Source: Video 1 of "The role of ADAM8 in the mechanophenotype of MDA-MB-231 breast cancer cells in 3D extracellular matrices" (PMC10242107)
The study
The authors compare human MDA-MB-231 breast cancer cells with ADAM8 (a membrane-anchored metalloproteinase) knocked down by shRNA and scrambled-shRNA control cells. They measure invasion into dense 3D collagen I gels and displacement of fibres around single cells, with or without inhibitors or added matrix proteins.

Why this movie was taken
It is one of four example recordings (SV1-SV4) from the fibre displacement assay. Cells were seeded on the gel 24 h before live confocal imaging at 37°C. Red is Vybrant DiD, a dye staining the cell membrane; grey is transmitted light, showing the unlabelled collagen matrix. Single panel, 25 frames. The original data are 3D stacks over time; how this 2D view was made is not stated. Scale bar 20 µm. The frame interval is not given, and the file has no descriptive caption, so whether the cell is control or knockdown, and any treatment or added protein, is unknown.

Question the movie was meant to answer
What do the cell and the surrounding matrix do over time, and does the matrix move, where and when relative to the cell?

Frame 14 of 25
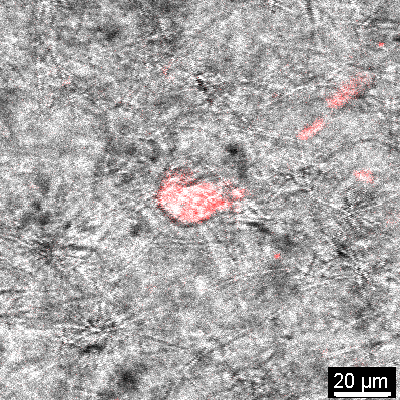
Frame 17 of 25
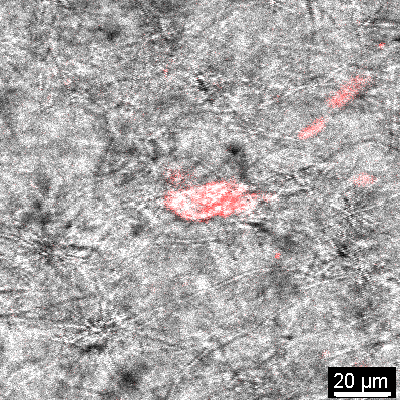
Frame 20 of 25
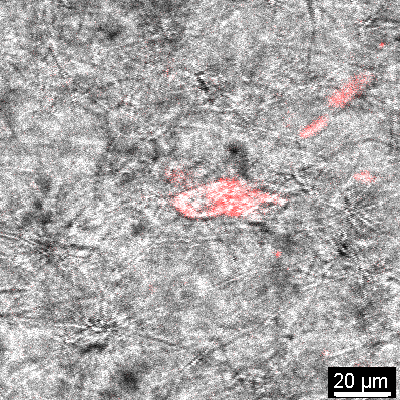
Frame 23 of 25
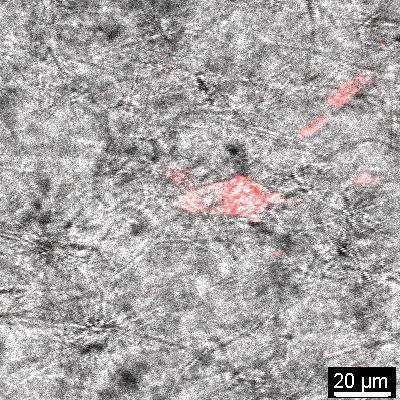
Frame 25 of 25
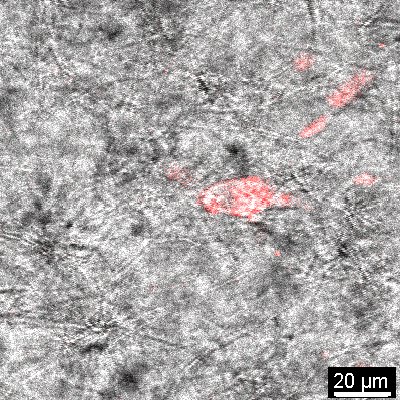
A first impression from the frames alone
Front traction builds while the cell is stretched and is lost as the rear snaps forward. Frames: my notes measured fibres beside the process moving toward the cell from about frame 17, reaching about 0.5 µm by frames 22-23. They return almost fully by frame 25, while the tail advances about 7 µm. Established knowledge: actomyosin tension between front and rear adhesions can load the matrix. Inference: releasing the rear may unload the front grip, so the two ends work as opposing anchors. The puzzle is that no matching strain or recoil was found behind the rear. The rear may grip many stiff points, grip outside this plane, or be held by confinement rather than adhesion.

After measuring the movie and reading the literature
Collagen pulled ahead of cell, only partly released
One breast cancer cell stretching through collagen pulled the fibres in front of it back by about a quarter of a micrometre; when its tail let go the fibres relaxed by only about a third, and whether the tail's release caused this could not be tested.

What could not be tested comes first. Whether releasing the tail unloads the front needs the order of two events, repeats, and labelled adhesions or ablation. The frames are about 5 minutes apart (120 minutes, supplement), the movie holds one rear snap, and 0 of 3 other movies show the coupling.

The movie shows one control (ADAM8-Ctrl) MDA-MB-231 cell in pure collagen. It rounds, sends out a process, stretches from about 18 to 40 µm, then brings its rear forward.

The first half of the observation holds for this cell. With remote drift removed, collagen ahead of the process moves toward the cell from frame 16. The regional median reaches 0.23 µm at frame 23, with 0.36 µm at the flank and slightly more than 0.5 µm in the smallest patches. Remote blocks stay within about 0.08 µm, and direct frame-to-frame tracking agrees. Front patches lose some similarity, so part of the motion may leave the plane.

The second half is overstated. As the rear advances about 9.6 µm between frames 23 and 25, front collagen moves back 0.076 µm, more than any remote block. That is about a third; remote-subtracted, 0.17 of 0.26 µm remains at the last frame. The process tip also advances about 4.5 µm in the final step, so slipping or renewed front grip fits as well.

Across all 24 steps, rear movement and front movement are not significantly related (rho 0.34, p 0.11), and the relation falls to 0.14 without the last two. The coupling therefore rests on the snap itself.

The stated puzzle softens. Collagen close behind the rear does shift toward the cell, by 0.08 µm against 0.01 µm remotely, though one direct comparison gave only 0.03. This is near the measuring floor and has the sign of an unequal two-ended pull.

One other movie speaks against generality: in Video4 an end retracts about 7 µm in frames 3 to 4 with no step at the opposite end. Video3 is too variable and Video2 has no comparable snap.

The paper plots scalar flow, in shells or box plots, so direction is lost and this event is not described. Elsewhere it is familiar: bladder cancer cells pull collagen and fibres near protrusions relax as the cell moves; fibroblasts show front and back dipoles; MDA-MB-231 strain energy fluctuates.

Seen: one front pull and its partial return. Untested: why it returned.

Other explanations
1) Front adhesion slip or renewal: the tip moves 95.5 to 100.0 µm at f25 as flank fibres return. Tip steps relate to front steps in f16-25 about as well as rear steps do (rho 0.62, p 0.08 vs 0.65, p 0.06). About 0.3; not separable at 5 min.
2) Fall in contractility or forward movement of the body, without anchor opposition: about 0.25.
3) Drift or scan jitter: rejected for loading; recovery also exceeds remote blocks.
4) Focus or fibre tilt: front patch correlation falls 0.93 to 0.88 by f23-25, remote stays 0.92, so local out-of-plane movement is likely and could add to or hide recovery. Not excluded for the small recovery; about 0.15.
5) Recoil before rear release: loading stalls at f22->23 (front -0.015, CI -0.04 to +0.005; far patches +0.01, CI -0.03 to +0.07). No early recoil shown, but none excluded below this size.

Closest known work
Nearest: PMC9098560 (opened): bladder cancer cells in collagen with time-resolved fibre fields; protrusions attach and pull, the rear detaches, and for J82 'cell movement produces relaxation of those fibers located near the end of protrusions'. Same: pull then relaxation near the protrusion. Differs: cell line, 10 min, larger displacements. What is left as new: only a possible link in time to rear release, in one MDA-MB-231 cell, untested.
PMC9395190 (opened): fibroblasts in cell-derived matrix, two phase-shifted front/back dipoles, relaxation attributed to local detachment; laser ablation relaxes matrix. Differs: cell type, periods of about 8 min.
PMC3316584 (opened): MDA-MB-231 in collagen, strain energy highest near poles, fluctuating about ±50%. Differs: no rear event timing in the passages seen.
PMC4909212 (opened): elongated MDA-MB-231 give dipole fields; static comparison.
PMC6863396 (opened): rear retraction in 3D matrix; no cross-cell matrix unloading in passages seen.

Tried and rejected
Red debris as independent fiducials: too noisy (0.1 to several µm). Synthetic shifts of -0.3, -0.7, -1.5 px came back as -0.16, -0.57, -1.36, with a constant offset of about +0.14 px also at zero shift: shifts of this size are detectable. Rear-step correlation did not support coupling beyond the snap. Earlier rear steps of 1.2-2.5 µm (5 of 5) gave no unloading, but only the f16->17 one came with any load to lose, so they are weak tests. Automatic outlines in Video3 and Video4 broke in places; fixed regions were also used for Video2 and Video4.

